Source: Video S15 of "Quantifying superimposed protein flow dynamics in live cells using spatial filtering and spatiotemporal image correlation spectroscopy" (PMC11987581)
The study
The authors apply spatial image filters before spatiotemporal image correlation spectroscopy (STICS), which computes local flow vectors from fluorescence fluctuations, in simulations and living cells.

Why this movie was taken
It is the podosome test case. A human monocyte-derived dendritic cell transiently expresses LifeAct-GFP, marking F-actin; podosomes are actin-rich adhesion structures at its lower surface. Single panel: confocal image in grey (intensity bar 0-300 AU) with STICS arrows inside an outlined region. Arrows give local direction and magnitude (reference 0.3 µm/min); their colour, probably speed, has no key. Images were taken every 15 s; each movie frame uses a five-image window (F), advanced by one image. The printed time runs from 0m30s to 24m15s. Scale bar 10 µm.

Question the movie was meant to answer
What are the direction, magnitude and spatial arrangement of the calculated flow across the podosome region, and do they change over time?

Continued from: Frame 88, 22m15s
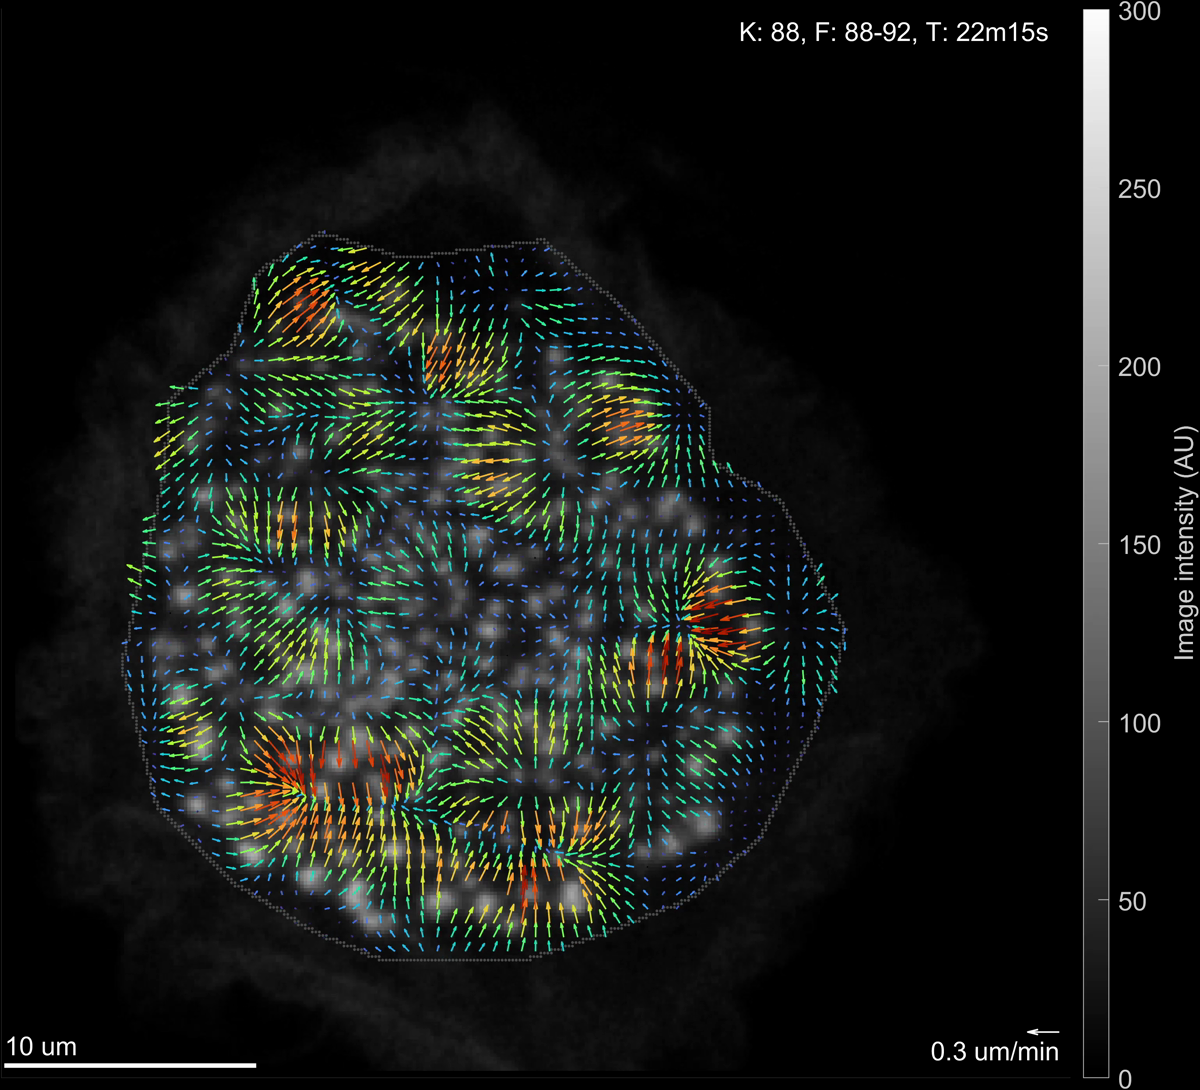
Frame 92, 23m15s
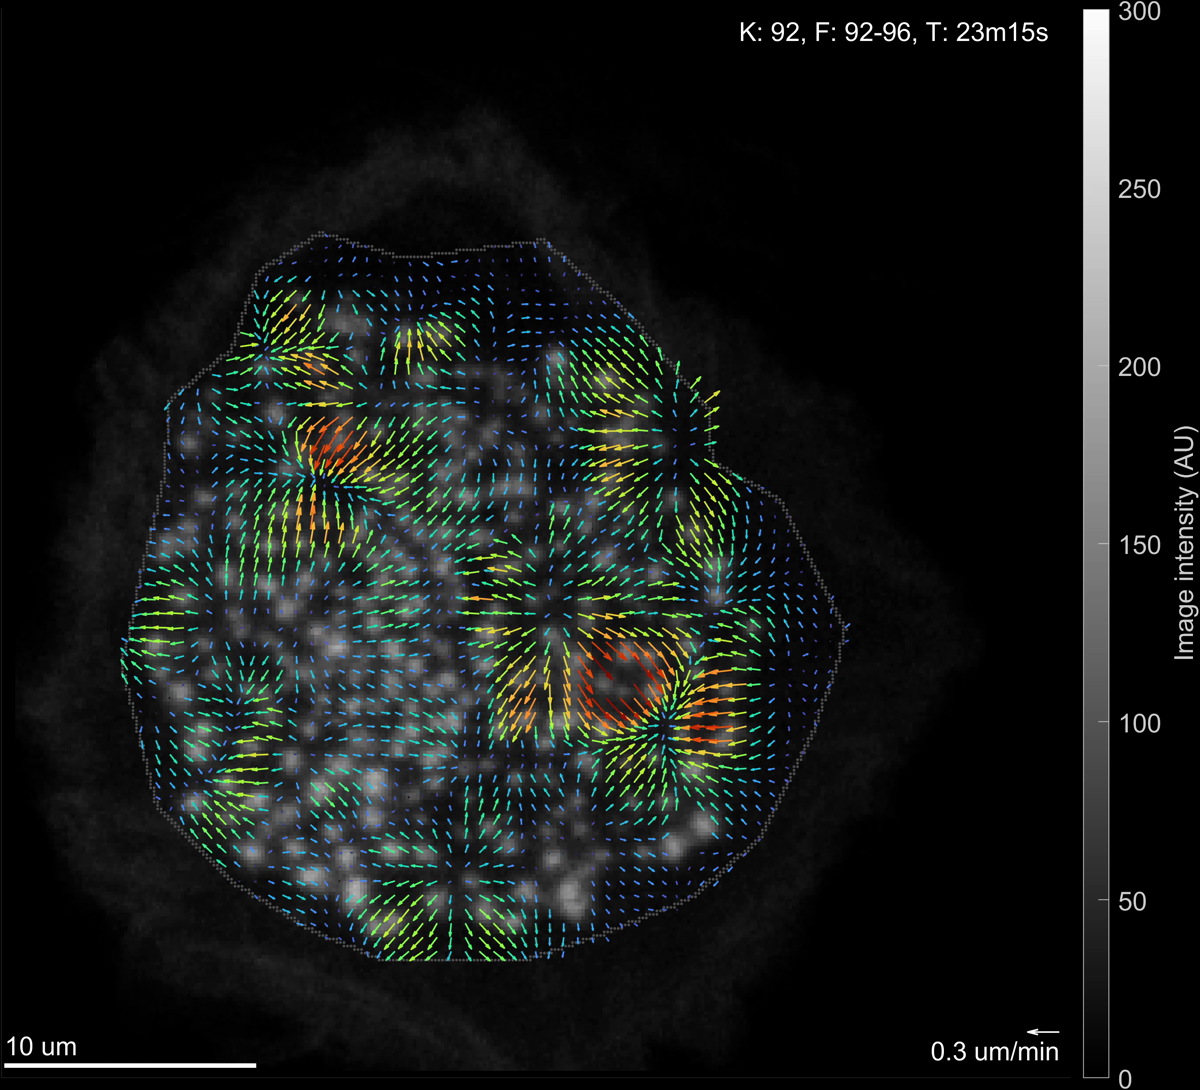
The dendritic cell has reassembled a dense podosome field from cloud to rear, and the opposing rear flows ended as their meeting zone filled. They stayed fast to 22m30s, weakened by 22m45s and were gone by 23m00s, leaving cores across the former gap, whose F-actin rose by more than a third. In the cloud, actin flows from flank and lobe sides met along a line at 22m45s to 23m00s; closely packed cores with little net flow now lie there, about a fifth brighter, again fitting local assembly.

The lobe's inward flow faded earlier, by 22m45s, so the two margins did not stop together, which weighs against coordination. Since 23m00s, inward lobe flow has returned nearer the rear, meeting fast flow from a darkened patch on the cloud side. Local disassembly in that patch is likely, though contractile pulling could contribute and dim actin makes the speed uncertain.

A brief divergence in core-poor actin between sparse end and lobe, fastest at 22m45s to 23m00s, is already weaker.

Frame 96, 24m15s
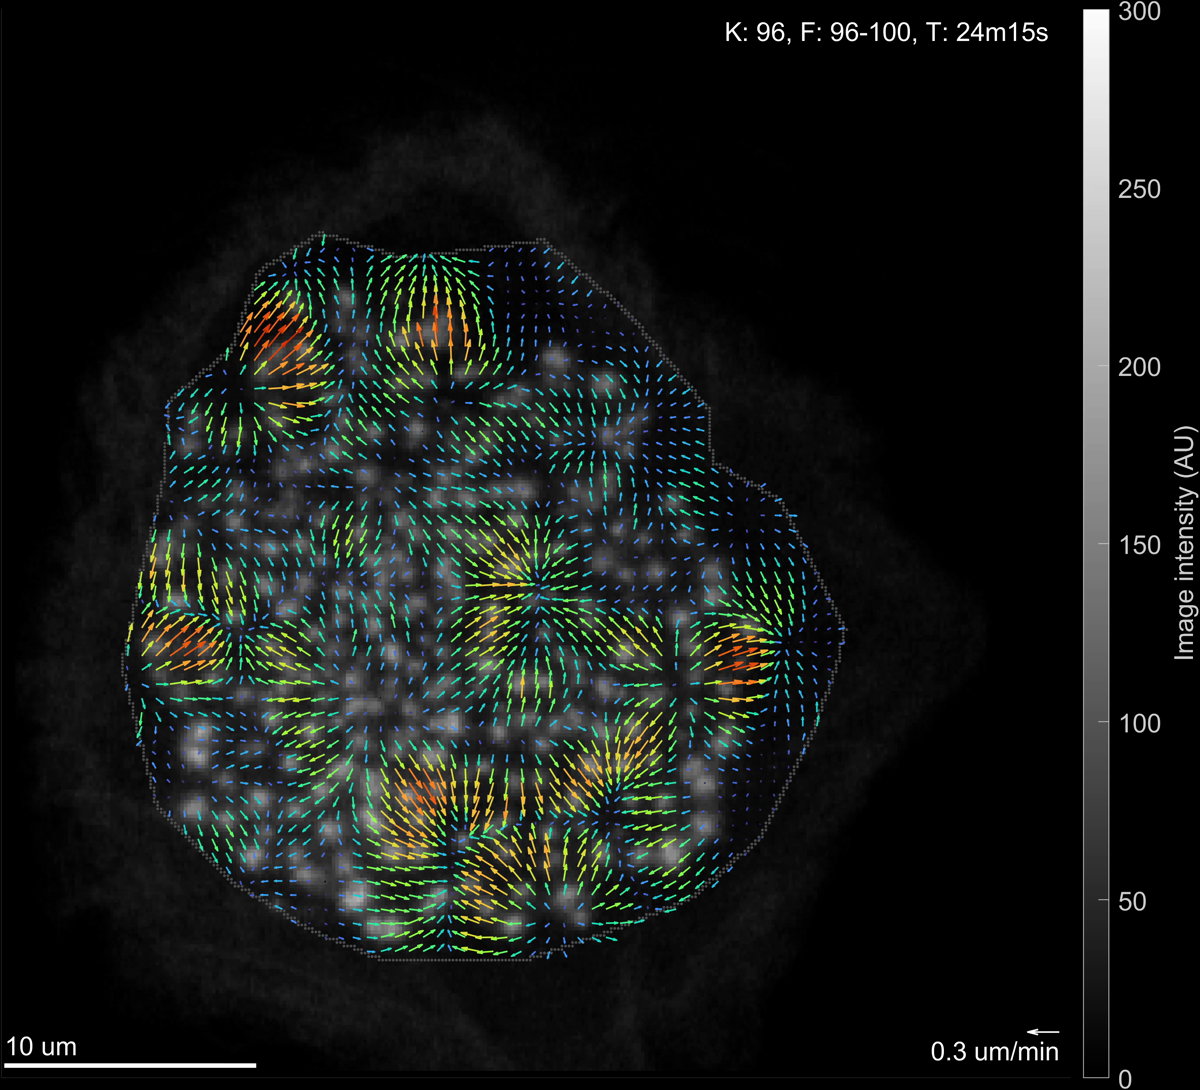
The dendritic cell ends the movie still remodelling its podosome cluster in separate patches. The dense field from cloud to rear has opened again, with F-actin thinned by about a tenth between its cores. Since 23m45s, vectors have converged in the rear and in the cloud-lobe gap, strengthening by 24m00s and persisting now. Both meeting points are still dim, but each has brightened by about a quarter, so podosomes are probably assembling there; actomyosin pulling could contribute.

The patch beside the lobe has slightly more actin, and its fast flow was gone by 23m45s, so any loss there was brief. Lobe flow has turned outward since 24m00s, while fast inward flow has appeared at the flank, which argues against one cell-wide direction. Fast flow toward the edge in the sparse end remains uncertain in dim actin.

Over 24 minutes, flow patches mostly lasted about a minute, while the cluster persisted. Recurrent local actin turnover, probably coupled between neighbouring podosomes, explains this better than steady transport.

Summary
This dendritic cell holds its substrate with a persistent podosome cluster whose F-actin is continually remodelled. From other work, Arp2/3 polymerises the cores, actomyosin cables link neighbours, and podosome actin fluctuates in waves that need polymerisation and myosin (PMC5062568, PMC10202956); this movie shows only LifeAct-labelled F-actin. At 0m30s cores crowded the cloud while flow converged, diverged or opposed itself in separate patches, and by 1m30s that pattern had been rebuilt although many cores remained. The cloud stayed dense for about nine minutes, with dips of only about 10 to 15%, then lost more than a quarter of its F-actin by 12m00s and never fully recovered, while the rest of the cluster kept its brightness. Cores formed rear arcs near 7m45s and 13m45s, joined cloud and lobe from 12m00s to 14m45s, left much of the lobe by 16m00s and only partly returned by 17m15s. Sources of flow lost F-actin and meeting points gained it almost everywhere. Individual cores advanced along the flow at only about 0.04 µm/min where vectors read 0.2 to 0.3, so local assembly and disassembly dominated, with contractile pulling possible.

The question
Largely answered for the calculated flow. It has no single direction: it forms patches a few micrometres across that converge, diverge or meet along lines. Magnitudes average about 0.1 µm/min and run from near zero to the 0.3 µm/min reference, which no drawn vector clearly exceeds. The dense cloud was slower than its surroundings until about 8 minutes. The pattern changes: vectors lose their correlation within about 45 s and tend to reverse after 75 to 120 s, beyond the overlap of the windows; 0m30s against 1m30s, then 6m30s, 12m00s, 18m15s and 24m15s show different layouts. Physically, the vectors mainly map where actin is gained and lost. The input was Gaussian-filtered over about 2 µm, which helps set the patch size. For the first window only, the unfiltered result is shown elsewhere in the study: the lobe and cloud patches recur, while extra fast patches at the rear and flank vanish with filtering. Exact speeds in dim actin remain uncertain. The study's unannotated movie of this cell labels the images 10 s apart, not 15 s; if so, times shorten by a third and speeds rise by half.

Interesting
First, flow predicted assembly: F-actin rose by about a quarter per minute at the strongest convergences and fell by slightly more at the strongest divergences, and some flows faded leaving bright cores, as with the isolated core at 10m00s to 11m00s. I am confident of the link, less of its cause, since a wave of turnover and real redistribution both conserve this pattern. Photoactivating actin and inhibiting Arp2/3 would test it.

Second, the dense cloud dispersed once, between about 9m00s and 12m00s, dimming in cores and inter-core actin together. I am fairly sure of the event; it may reflect loss of a local nucleating or contractile centre. FRAP and myosin imaging inside and outside the cloud could separate these.

Third, several margins changed almost together around 16m45s, 21m15s and 22m00s, but such coincidences are about as common when the margins' records are shifted in time, so coordination of lobe, flank and rear is not supported. The sparse end and rear did vary together more than expected, which might be a cell-wide or a focus effect. More cells and a focus reference would test it.

